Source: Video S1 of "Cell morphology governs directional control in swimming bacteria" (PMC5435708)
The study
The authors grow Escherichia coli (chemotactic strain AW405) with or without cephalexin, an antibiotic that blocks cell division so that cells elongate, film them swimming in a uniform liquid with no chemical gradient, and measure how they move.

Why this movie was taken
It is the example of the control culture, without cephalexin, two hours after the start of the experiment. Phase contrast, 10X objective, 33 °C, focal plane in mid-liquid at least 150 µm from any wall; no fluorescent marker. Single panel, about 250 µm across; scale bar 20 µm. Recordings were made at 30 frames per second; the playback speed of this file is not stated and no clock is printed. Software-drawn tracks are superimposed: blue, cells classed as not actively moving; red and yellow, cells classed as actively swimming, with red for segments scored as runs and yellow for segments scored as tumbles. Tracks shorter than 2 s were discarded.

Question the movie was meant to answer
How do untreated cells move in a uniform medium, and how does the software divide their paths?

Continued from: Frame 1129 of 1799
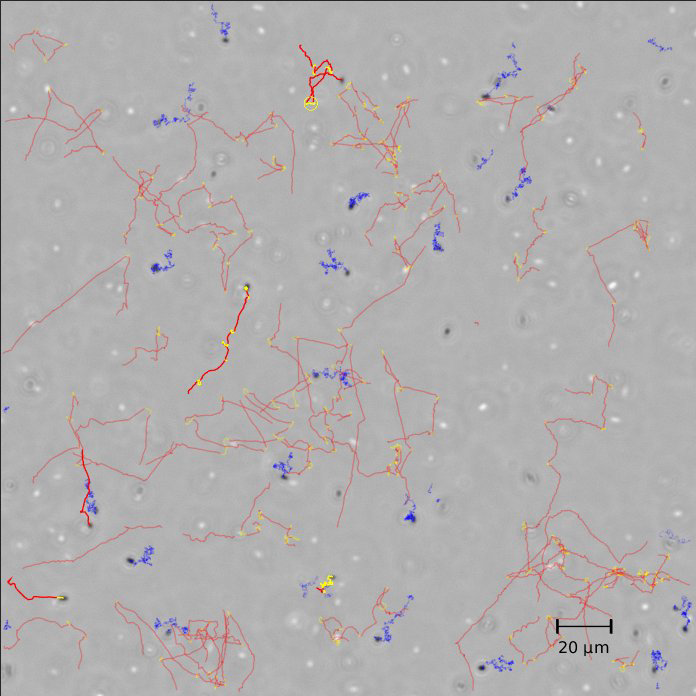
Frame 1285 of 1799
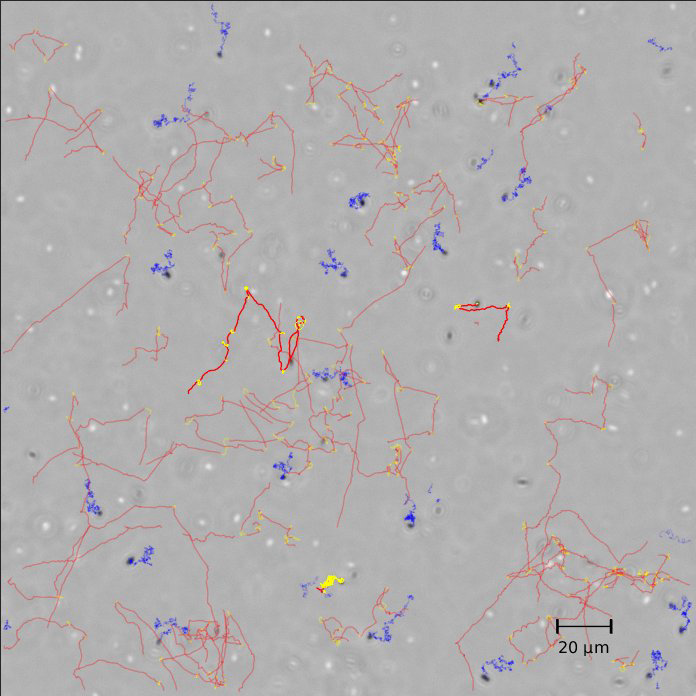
The left-of-centre swimmer shows that one cell's tumbles can reorient it little or greatly. After holding course through several tumbles, it now turns by about 120° and 35°, then nearly reverses twice. If playback is frame for frame, it returns to roughly 18–20 µm/s after the larger turns, so its bundle keeps re-forming with similar thrust. The change probably lies in how many filaments leave the bundle and for how long. A newcomer right of centre likewise turns by about 105°, runs 19 µm and nearly reverses.

Other motors sustain long propulsion: at lower left, a swimmer covers some 60 µm between tumbles, though another track crosses close by, leaving its identity less certain. At upper left, a cell arcs through about 60° with no tumble scored.

The lower-centre cell ends only about 5 µm away, still scored as tumbling throughout. It makes no run, but its steps remain larger than those of the inactive cells, so feeble propulsion without a stable bundle still fits better than Brownian motion.

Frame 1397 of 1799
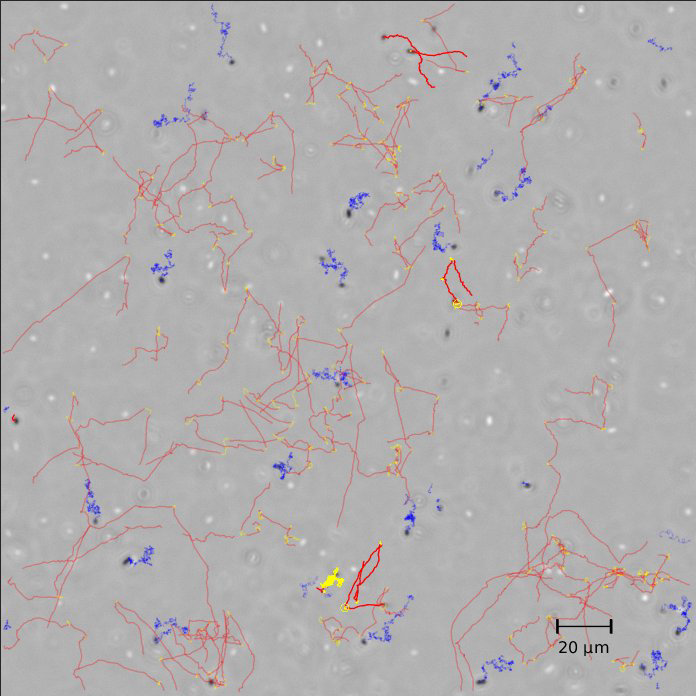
The motors of a new swimmer beside the lower-centre wandering cell now switch about once a second, if playback is frame for frame. It nearly reverses at two successive scored tumbles, with runs of about 23 and 27 µm between turns, then turns by about 125° into another run. It makes some 30 µm/s along both legs, so each re-formed bundle delivers similar thrust. Its neighbour is still scored as tumbling and ranges over about 6 µm without a run; it keeps outpacing the inactive cells, consistent with weak, poorly directed thrust.

At lower right, another swimmer arcs smoothly through roughly 90° over some 60 µm and leaves the field with no tumble scored. Such a smooth bend looks unlike a missed tumble; an off-axis bundle or accumulated rotational diffusion is more likely.

Right of centre, a track ends after repeated tumbles and another starts close by, perhaps the same bacterium. This swimmer runs about 14 µm, pauses for roughly 0.6 s at a tumble, and comes back. At the top, newcomers' tracks cross, leaving identities uncertain.

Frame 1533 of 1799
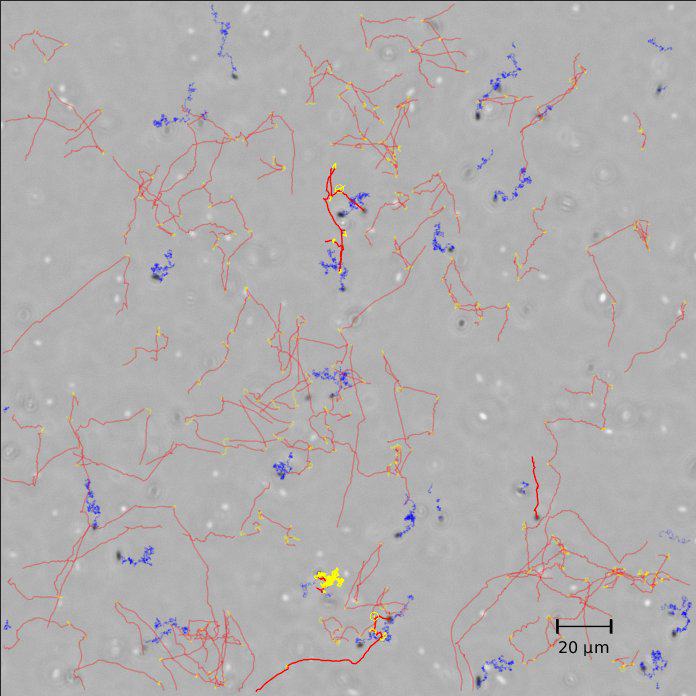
Tumbles again range from slight to near-complete reversals within a single bacterium. A new swimmer above the centre nearly reverses at one tumble, turns by only about 30° at the next after some 13 µm, then runs about 25 µm before nearly reversing again. It then bends sharply, tumbles and passes close by an inactive cell, which stays put. Frame-for-frame playback gives about 20–25 µm/s, so its bundle probably keeps re-forming with similar thrust.

At the bottom, another cell swims into the field and covers about 50 µm before repeated tumbles hold it within some 10 µm. This shift fits a chance rise in clockwise bias, though an inactive cell nearby could also contribute.

A swimmer entering from the left turns by roughly 90° at a tumble, runs some 20 µm, then makes a similarly sharp turn with no tumble scored, a likely missed event.

The lower-centre cell moves about 6 µm in roughly 2 s, then lingers. Only a segment of about 2 µm is scored as run, but a shift this quick is well beyond what the inactive cells usually manage, so intermittent weak thrust is likely.

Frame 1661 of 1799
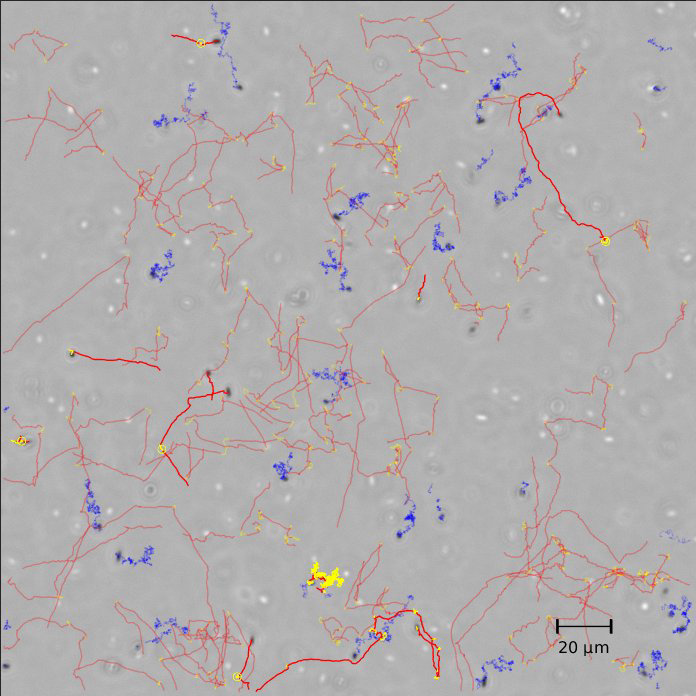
The bottom swimmer's confinement beside an inactive cell was temporary. It runs clear, turns at a scored tumble and covers about 25 µm. After pausing roughly a second at another tumble, if playback is frame for frame, it nearly retraces its path for some 18 µm. Its motors therefore still switched and its bundle re-formed, which argues against lasting attachment to the neighbour.

At upper right, a cell makes a long run of about 80 µm after a tumble, then arcs through roughly 140° over its last 20–25 µm with no tumble scored. It makes about 25 µm/s and slows near the bend, so a brief partial unbundling is plausible; an off-axis bundle or contact with inactive cells there could also bend it.

Left of centre, a swimmer turns by about 70° at a tumble and regains some 25 µm/s before crossing another track.

The lower-centre cell ranges over some 5–9 µm, still scored mostly as tumbling. It keeps spreading faster than the inactive cells, again consistent with weak thrust that never settles into a run.

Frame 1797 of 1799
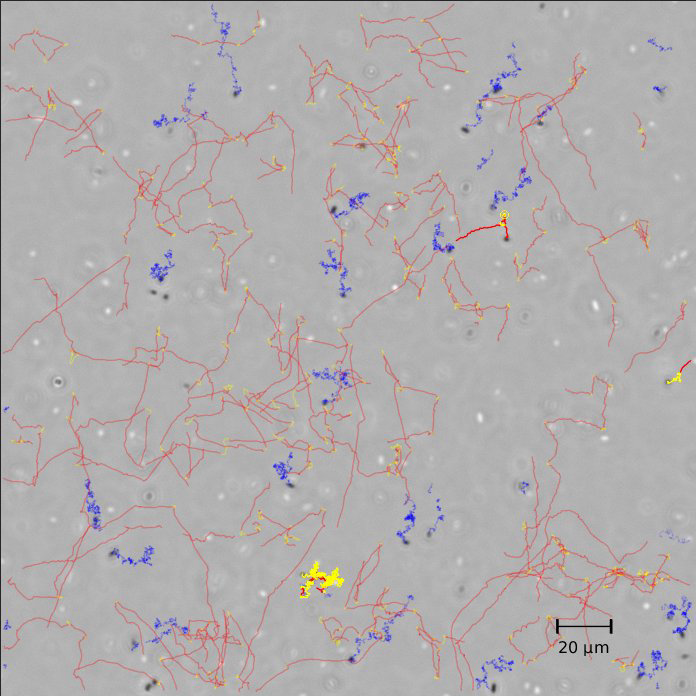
The population ends as it began, each bacterium alternating thrust and motor switching independently. At the bottom, a swimmer runs almost 70 µm at about 30 µm/s if playback is frame for frame. It then turns back by about 150° at a scored tumble and runs some 20 µm at similar speed, so its bundle re-formed with comparable thrust. It passes close by the lower-centre cell, which wanders over about 10 µm, more than the inactive cells do in that time, though without a real run.

Left of centre, one cell bends and tumbles mostly to the same side, tracing an open loop with an unscored bend of about 60° at its end. Its neighbour spends about 0.8 s at a tumble and leaves at roughly 60°, then tumbles again and turns sharply before its track ends.

The upper-right cell runs about 30 µm almost antiparallel to its earlier path at about 28 µm/s, so its unscored bend left no lasting loss of thrust.

Throughout, paths show no obvious shared direction, as expected without a gradient, but the run–tumble scoring probably undercounts reorientations.

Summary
*E. coli* here swims by two motor states. From other work, counterclockwise rotation bundles the flagella and drives a run, while clockwise switching, favoured by CheY-P, loosens the bundle and reorients the cell. Flagella and CheY-P are not visible, so mechanism is inferred from paths. Frame-for-frame playback would make the movie about 60 s, and the inactive cells support it: they then diffuse at about 0.4 µm²/s, roughly right for a bacterium this size at 33 °C.

By 5–13 s (frames 153–393), swimmers alternate runs with turns ranging from slight to near-complete reversals. Cells confined to about 10 µm by repeated tumbles later break free (frames 529–817, about 18–27 s), so confinement is often a phase. Speed is commonly 20–30 µm/s, reaches 40–45 µm/s in some runs (frames 393, 661), and usually recovers after a tumble. Some pauses may be swimming in depth, since one cell blurs while barely moving sideways (frame 857, 29 s). Many cells do not swim; they diffuse and share a slow drift of about 0.3 µm/s. The same pattern persists to 60 s (frame 1797), with no common heading among swimmers, as expected for an adapted population without a gradient.

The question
The movie answers this partly. Untreated motile cells perform an irregular random walk of runs and tumbles, clear in frames 153, 393, 745 and 1797. The software marks slow, sharply turning points as tumbles and the propelled stretches between as runs, and labels jiggling cells inactive. The division is imperfect: sharp turns are scored as run (frames 205, 581, 1533), and a lower-centre cell is scored almost wholly as tumbling for about 25 s (frames 1048–1797). That cell spreads several times faster than the inactive ones, so it is probably active but weakly propelled; one endless tumble describes it poorly. The tracks cannot give the scoring rule or true tumble rate, because bundles are unseen, depth is lost and tracks break. Without treated cells, they also say nothing about elongation.

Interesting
Many cells do not swim. At frame 393, roughly 20 tracks are inactive against about six current swimmers, though swimmers leave focus faster. By the end, a few inactive traces span about 20 µm or more. The shared drift could carry a cell some 15 µm in a minute, and diffusion adds most of the rest, so propulsion is not needed to explain them. I am confident of the subset, not its cause. Flagellar staining, a membrane-potential dye and killed cells would help.

Some swimmers nearly retrace their paths (frames 393, 661, 1797). They may swing the body round or swim off with the other pole leading. I am fairly sure of the turns, unsure of the mechanism. High-speed imaging of labelled flagella and one marked pole would decide.

Smooth arcs of 80–100° without a scored tumble (frames 745, 1397) could reflect off-axis bundles, partial unbundling or rotational diffusion. My confidence is moderate. Three-dimensional tracking of wild-type and *cheY*-deleted cells, which rarely tumble, would test this.

